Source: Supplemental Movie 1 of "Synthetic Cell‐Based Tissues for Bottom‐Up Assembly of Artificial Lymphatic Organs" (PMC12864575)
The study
The authors build millimetre-sized lymph-node-like tissues (lymphBUTs) from synthetic cells, which are soft PDMS oil droplets coated with a fluid lipid bilayer (dsLBs) and linked by biotin and streptavidin. The droplets can carry anti-CD3 and anti-CD28 antibodies to stimulate T cells. They culture primary human immune cells with these tissues and study the cells' behaviour and activation.

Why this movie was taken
It is the live imaging of T cells in the synthetic tissue. Human CD8+ T cells (80,000) were co-cultured with a lymphBUT for 72 h, then stained with Hoechst 33342 (cyan, T cell nuclei). Magenta is most likely the dye-labelled lipid membrane of the dsLBs. The lymphBUT was held between glass slides with about 100 µm spacers to stop it moving. Laser scanning confocal, 10x objective, one frame every 2 min for 15 h; clock in h:min:s. The biotin content, antibody density, scale bar length and whether frames are single planes are not stated for this movie.

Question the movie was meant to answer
What do the T cells do within the synthetic tissue over 15 h, and where in it are they found?

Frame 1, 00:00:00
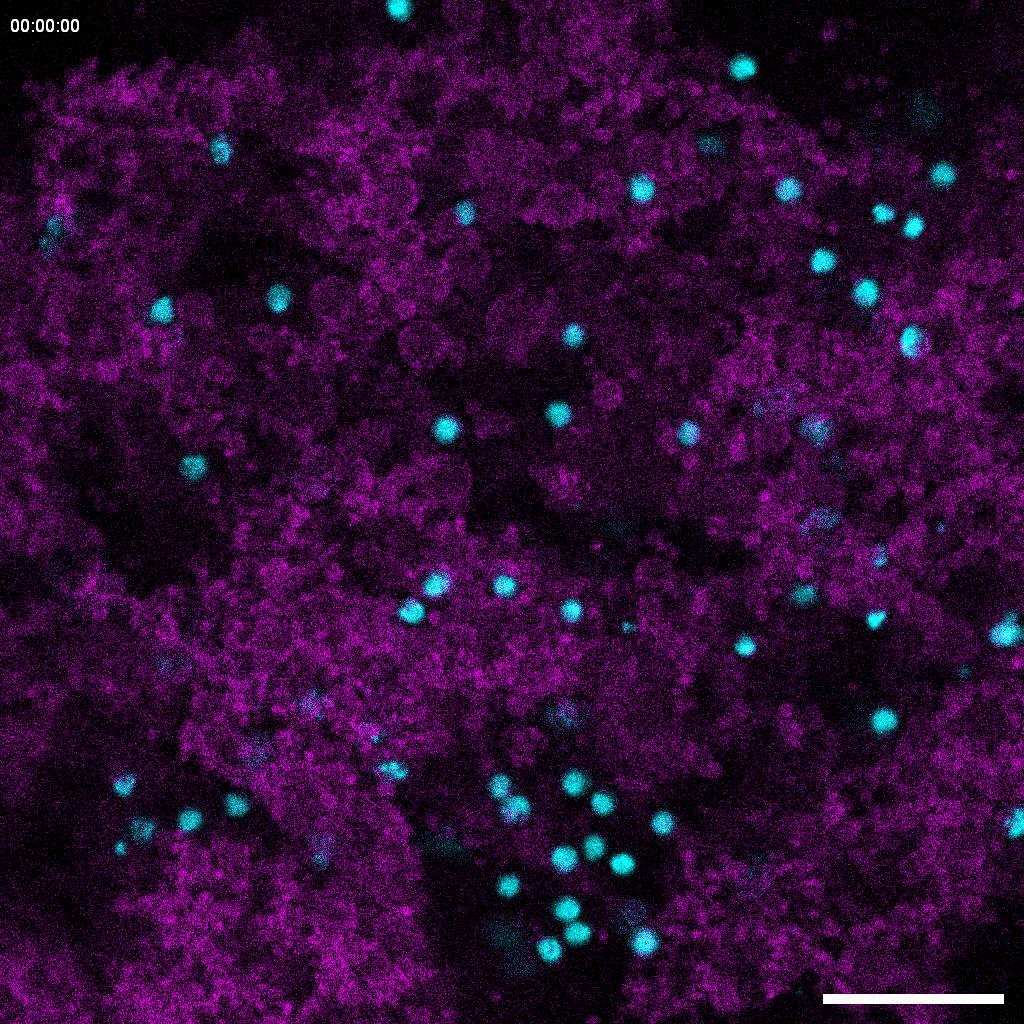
This is a minimal artificial lymph node: human CD8+ T cells living among soft, cell-like oil droplets that biotin-streptavidin bonds hold together as a porous tissue. In a real node, T cells crawl along a stromal network and pause on antigen-presenting cells. Here the droplets stand in for both, and their fluid bilayer could let any anti-CD3 and anti-CD28 they carry gather under a T cell and engage its receptor and co-receptor. Whether this batch carries the antibodies is not stated. The movie asks whether the T cells migrate, settle, cluster or divide in this material, and where. Hoechst shows only nuclei, so contacts, cell shape and activation must be inferred.

After 72 h together, T cells are already spread through the tissue. The droplet membranes form dense, irregular masses, with some round outlines visible, broken by droplet-free spaces. Many nuclei lie in or beside these spaces, including a loose group of about a dozen in the lower central gap, while others sit among the droplets. Fainter nuclei are probably at other depths, so the cells occupy the tissue's thickness. Most nuclei are compact, round and separate, without the large tight clusters strongly stimulated T cells often form. A few small, bright bodies could be condensed, dying nuclei or partial sections. One frame cannot show who is motile.

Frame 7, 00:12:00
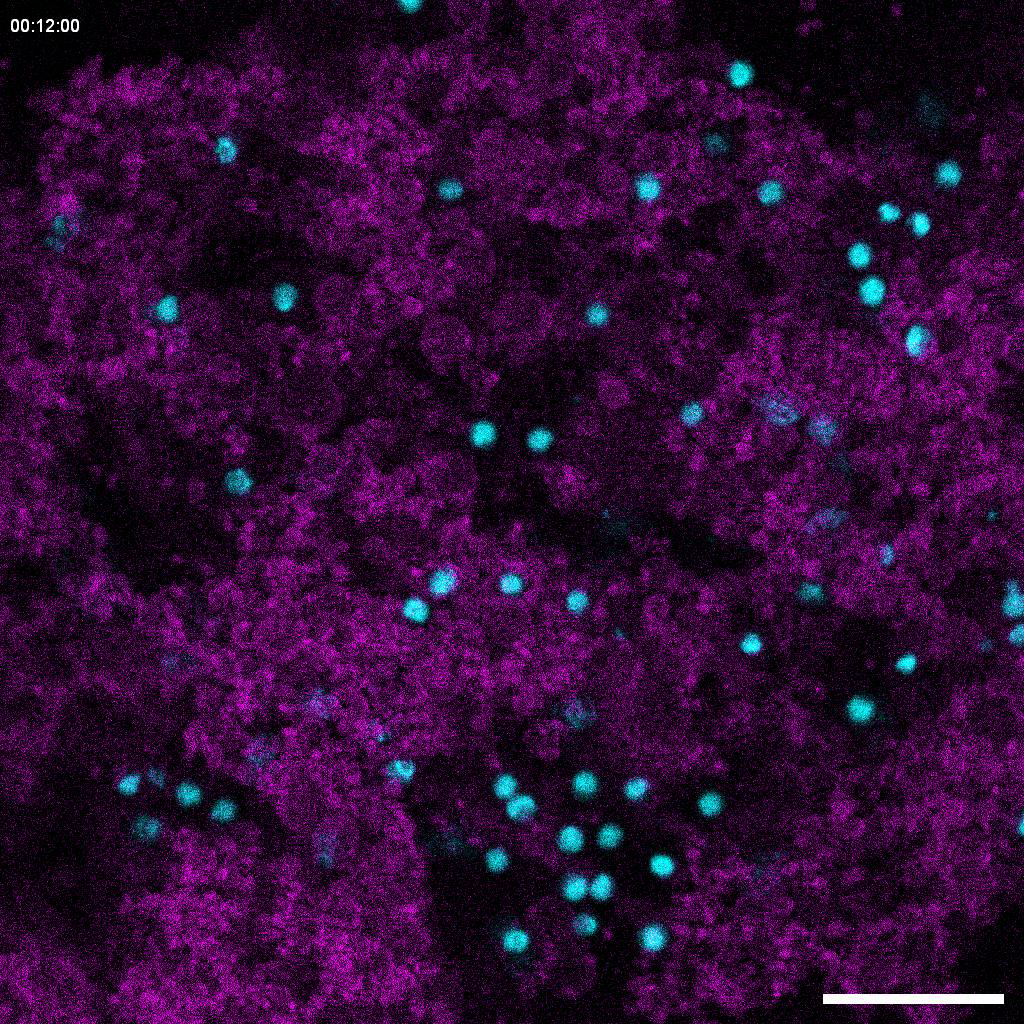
The T cells have split into movers and stayers. Once the small shift shared by the whole tissue is discounted, many cells in the droplet-poor spaces travel roughly one to two nuclear diameters in 12 min, while those wedged among droplets, such as the row above the lower gap, mostly hold still. Two cells in the central gap close about half the distance between them, and the lower group loosens as several members move apart. The differing directions argue against one bulk flow.

Slow crawling along droplets or glass is possible, but loose cells in fluid could wander this far by thermal motion alone, so persistence must decide. So far there is none: each 2 min step is unrelated to the one before. One small, bright nucleus in the right-hand gap heads downward over the last few minutes, but it also turns over as it goes, as a passively tumbling, possibly condensed cell would. The stayers may be physically confined or adhering, perhaps through antibody engagement. The droplet masses barely rearrange, so their bonds hold while cells move. I see no division.

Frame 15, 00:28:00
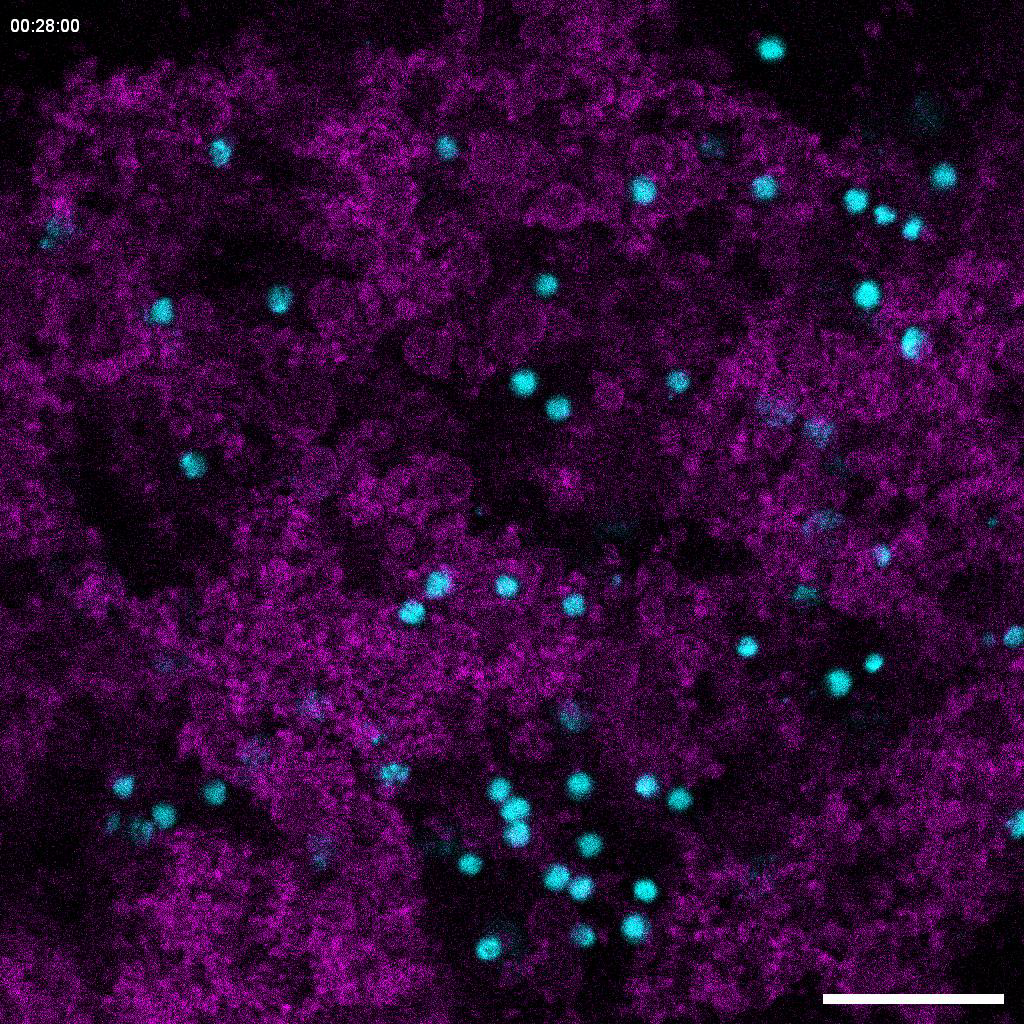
The moving T cells look as if they hold a direction, but their paths are no straighter than random steps would give. One cell beside the upper droplet masses moves upward, one at the left gap moves outward, and a third first climbs, then turns left. Each covers one to two nuclear diameters in 16 min, at most about 1 µm/min if nuclei are about 7 µm, against more than 10 µm/min for T cells in real lymph nodes (PMC4865483). Successive steps are uncorrelated, so passive wandering explains these cells as well as crawling that turns within a couple of minutes.

Cells also meet. The central pair comes close by 18 min and then drifts up side by side, but their centres stay nearly two nuclear diameters apart, so contact is not shown. In the lower gap, one cell moves left between 14 and 18 min and stays beside two others as a chain of three; those two have hardly moved since the start. Adhesion through LFA-1 and ICAM-1 could hold the newcomer, but confinement could too. The row among the droplets still holds its place.

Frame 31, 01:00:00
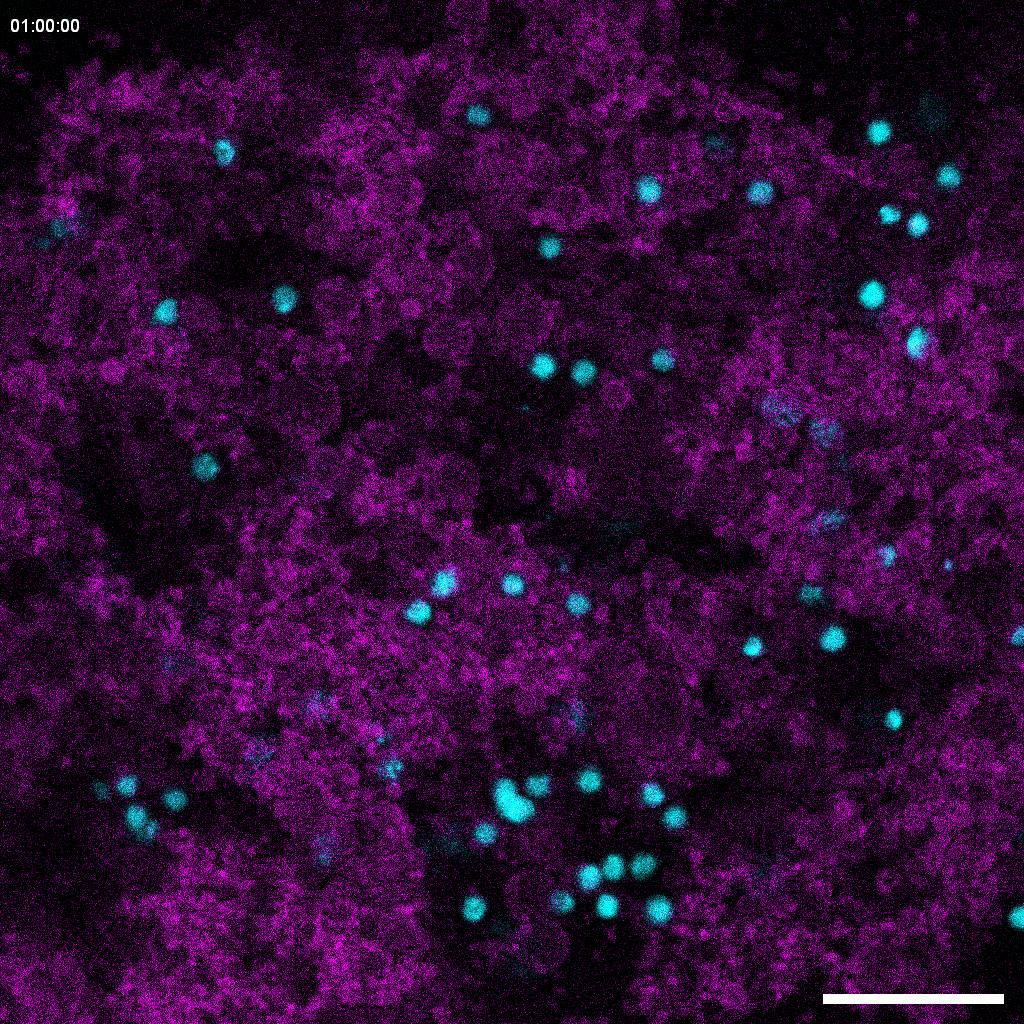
Some T cells are now gathering around cells that do not move. In the lower gap, two neighbouring cells have kept the same places since the start; the newcomer beside them folds against them by about 38 min, making a compact clump, while another cell travels roughly three nuclear diameters to its edge and another approaches from below. The newcomers arrived from separate positions, so the clump is not the product of division. Adhesion of loose cells to an anchored pair would explain its stability, but Hoechst cannot show contacts, and crowding in a shared pocket could also hold it. A dim cell joins the looser group below, probably from another depth.

Elsewhere, one cell leaves the line of three at the upper right tissue edge and heads outward. The cell that had climbed beside the upper droplet masses stops by about 50 min, as if it had stuck or reached a snug pocket, another upper cell stalls, and the central pair hovers with a fluctuating gap. Moving cells still show no directional memory from step to step. The row held among the droplets stays put.

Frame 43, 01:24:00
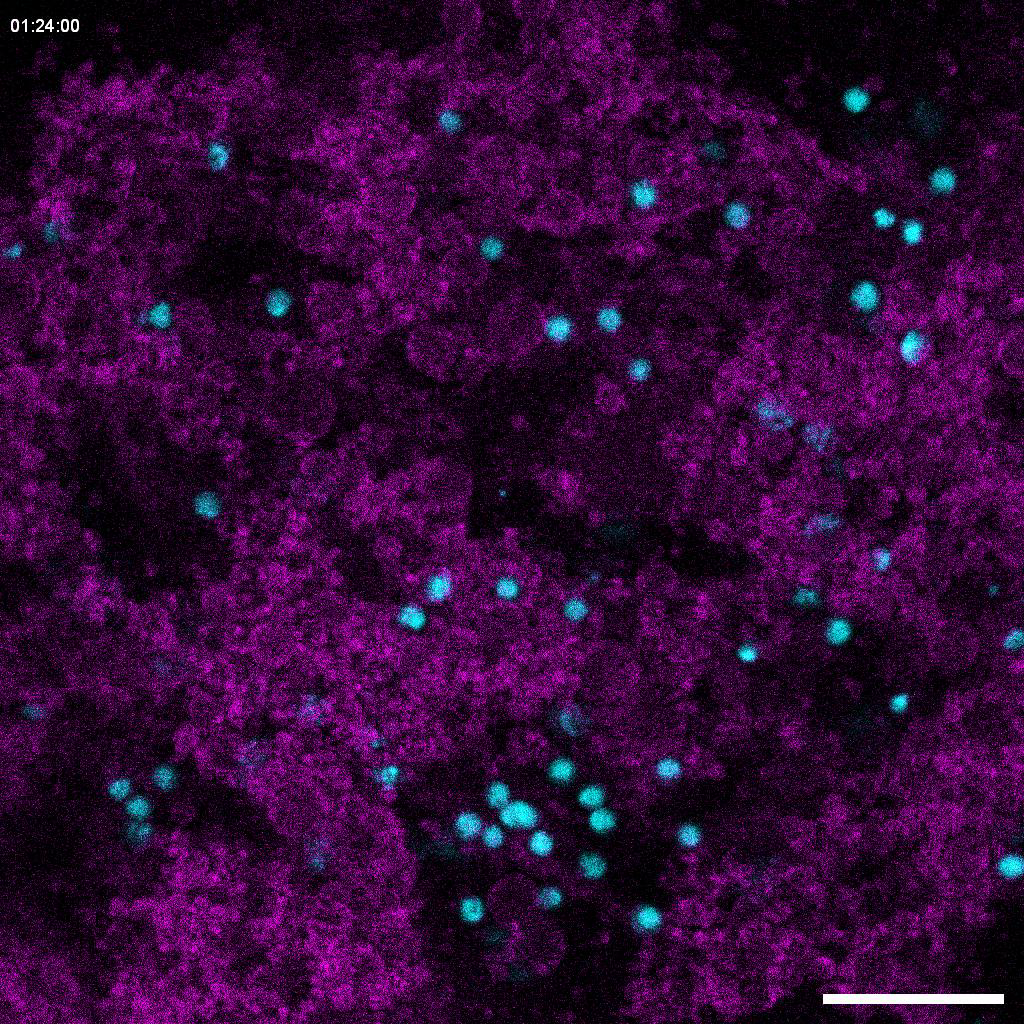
The T cell clump turns out to be fluid around a fixed centre: visitors join, loosen and swap places, while the two anchored cells stay where they were. By 1:08 the compact clump in the lower gap has opened into distinct nuclei, then packs again in a new arrangement, so I overstated its stability as a whole. The loose group below it then breaks up. Two of its members climb to sit beside a cell above, while another closes on the clump. The gap still holds about fifteen nuclei, so its cells are redistributing, with no sign of division.

Adhesion among the visitors is probably brief or weak, as in T cells that scan each other without forming lasting contacts, though chance encounters would look alike. Two cells at the bottom of the gap barely move, which argues against uniform flow, though they may be attached.

Elsewhere, the central pair moves up side by side, and a cell just above it drifts left by about two nuclear diameters. Such pauses and runs can look like intermittent crawling, but steps remain uncorrelated, so random wandering produces them as well. The row among the droplets still holds.

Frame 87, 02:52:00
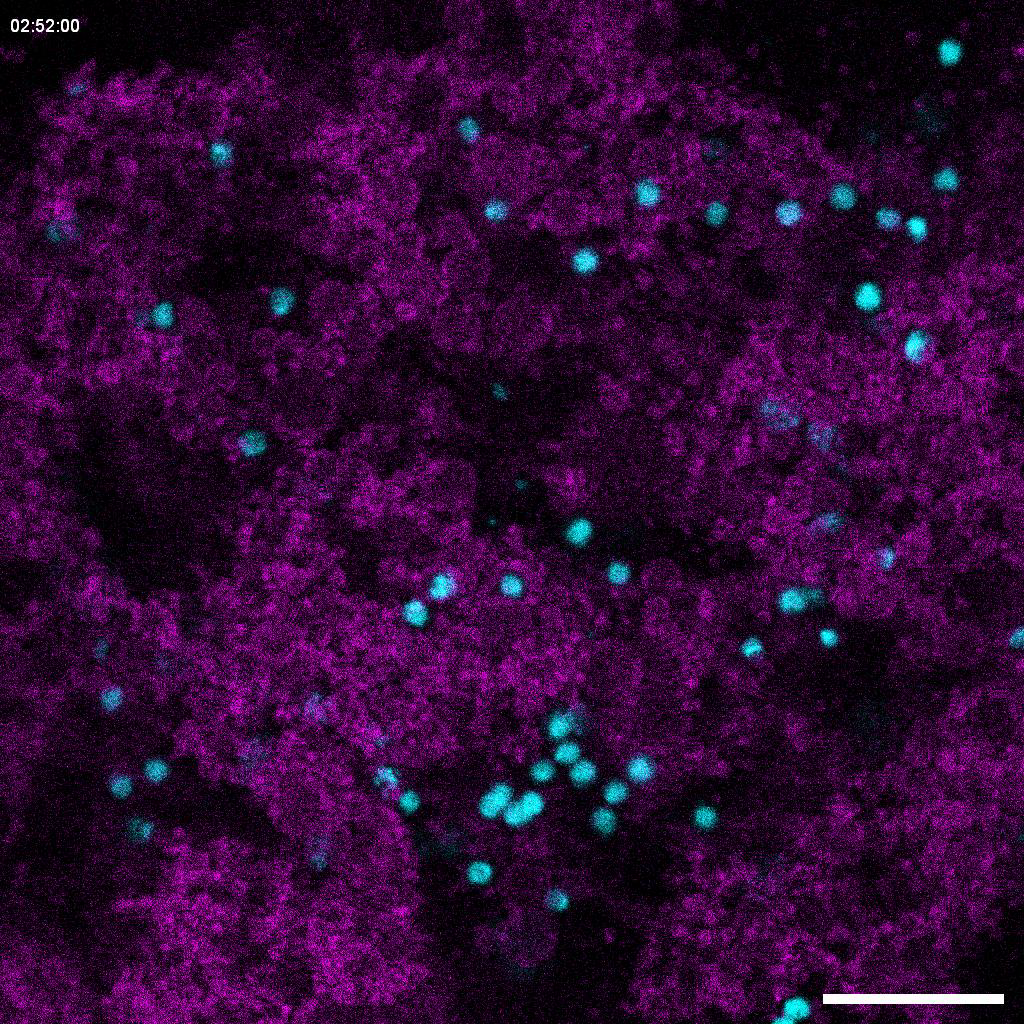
The free T cells are shifting in a shared direction and collecting against droplet borders. Upward displacement recurs in the lower, left and right-hand gaps. One cell climbs about six nuclear diameters from the bottom of the lower gap by 2:38, then stops beside cells at its upper rim, where several now form an arc; a brighter clump persists to its left. In the right-hand gap, two cells reach the upper-left margin beside a dim stayer.

This common bias weakens my 12-min argument against bulk flow: slow flow could sweep loose cells along until droplets stop them. Crawling or a directional cue is also possible, since one cell leaves the clump leftward to settle beside a cell at the droplet edge, and the upper central cells spread up and rightward, separating the pair.

The row among the droplets stays nearly still, except that its rightmost cell drifts toward the central gap, so adhesion or wedging is not permanent. I see no division.

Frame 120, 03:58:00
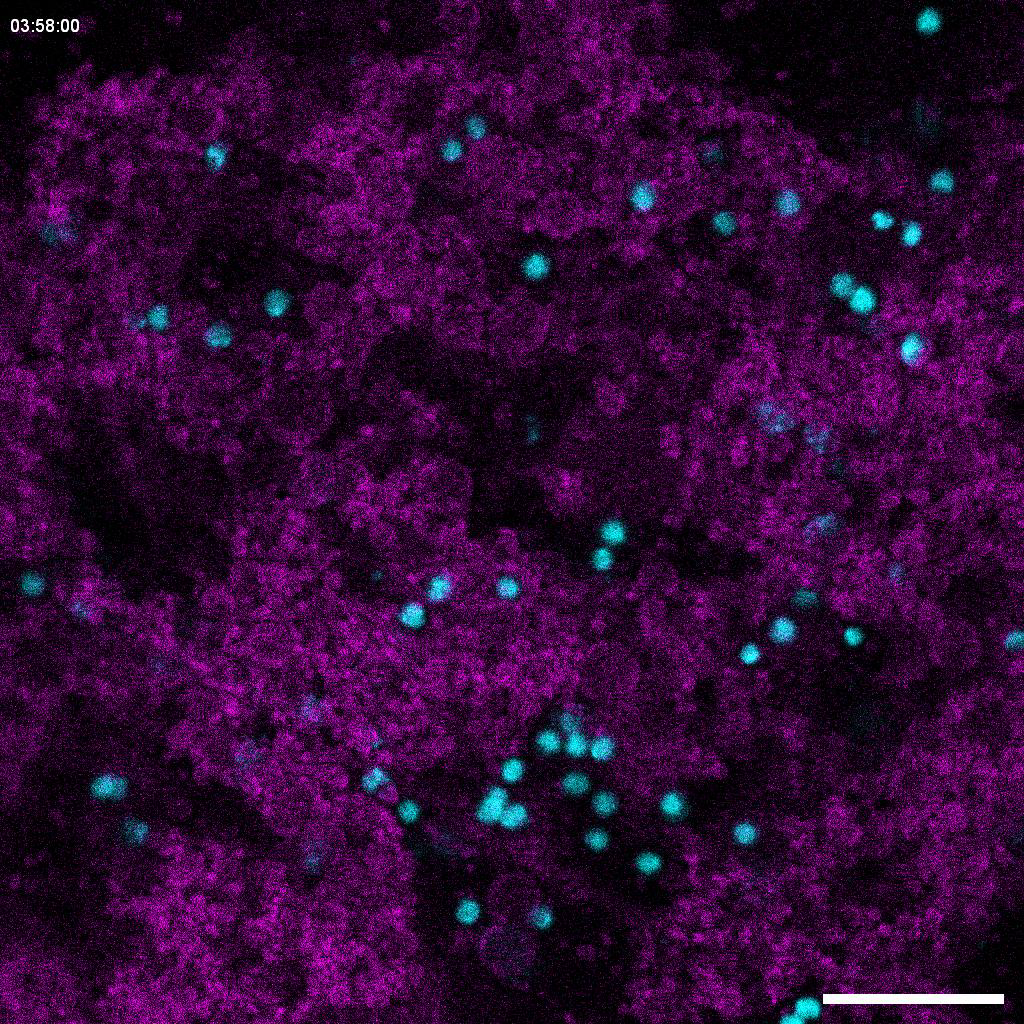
The shared upward drift has broken down, and each free T cell is now following its own course. In the lower gap, the two bottom cells sink while those at the right spread outward, so the steady sweep I proposed earlier cannot explain this interval. What remains looks like random wandering: successive steps are uncorrelated and add up to no more than chance would give. One cell climbs from the left gap's edge by about five nuclear diameters in 66 min, until it sits between two stayers, but an occasional run this long is expected among dozens of wanderers. Meanwhile a right-hand gap cell loops down and back.

Meetings are common. The cell that left the held row comes close against a bright cell in the central gap by 3:48, one upper cell climbs to the neighbour that settled early in the movie, and another descends to a bright stayer at upper right. T cells may scan and briefly adhere, though chance encounters in shared pockets would look similar. The lower clump keeps reshaping into a row, column or knot around its two fixed cells, while the rim group persists. The other three cells of the row stay put, consistent with wedging or adhesion. I see no division.

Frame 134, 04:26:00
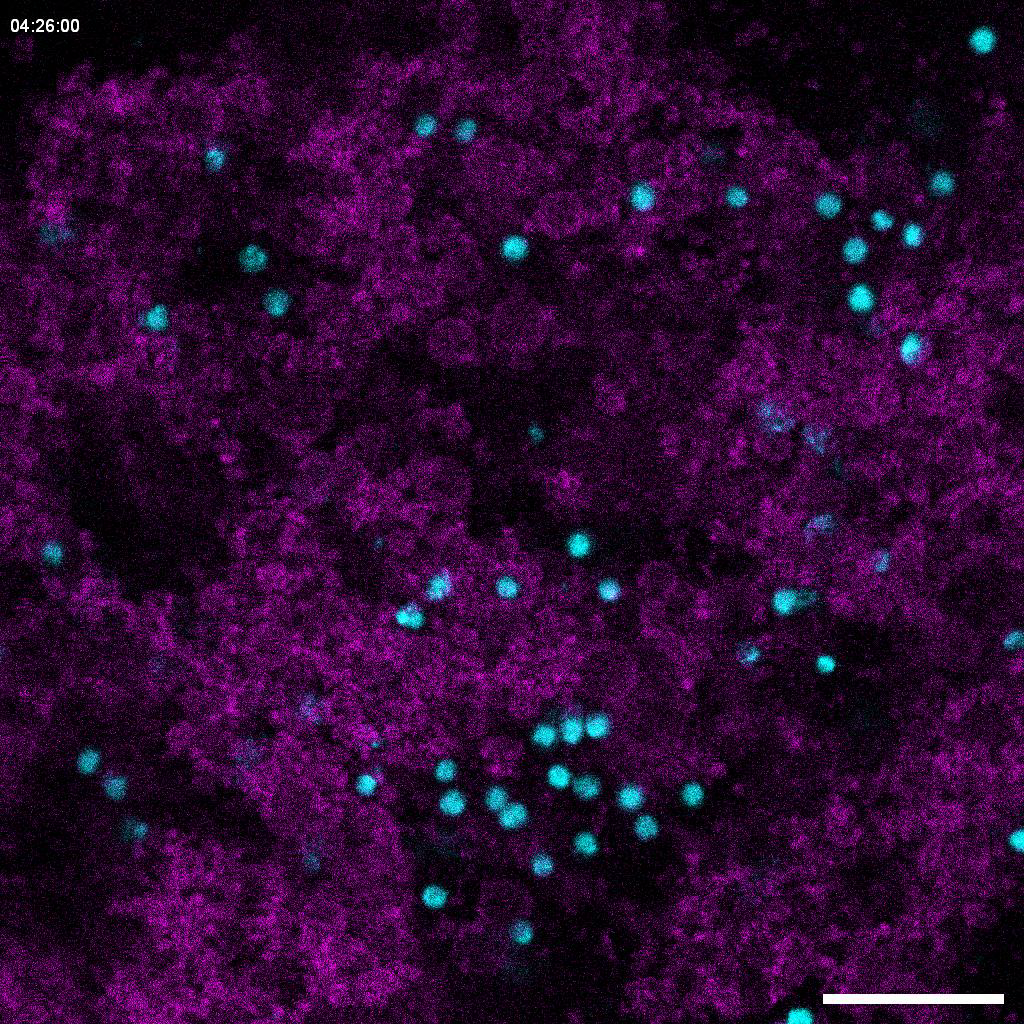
Most T cell contacts prove brief: several that met in the last interval have already parted, as weak, scanning-type adhesion or chance encounters would produce. In the central gap, the cell that had left the held row separates from its bright partner within about 15 min and returns to the droplet edge near its old place. At upper right, the cell that had descended to a bright stayer climbs away. The lower clump loses a cell on each side, leaving its two fixed cells nearly bare; the one leaving rightward briefly reaches the rim group, whose upper row of three stays together.

The cell that stopped between two stayers near the left gap resumes its climb, passes close to one stayer and continues upward, about 3.5 nuclear diameters in 28 min, while both stayers hold still. It looks purposeful, but other cells turn back, as the two that had spread to the lower gap's right now do, and step directions remain unrelated, so random wandering covers both.

At lower left, one elongated nuclear signal resolves into two normal-sized nuclei. Overlapping cells separating is likelier than division, as no condensed mitotic figure appears.

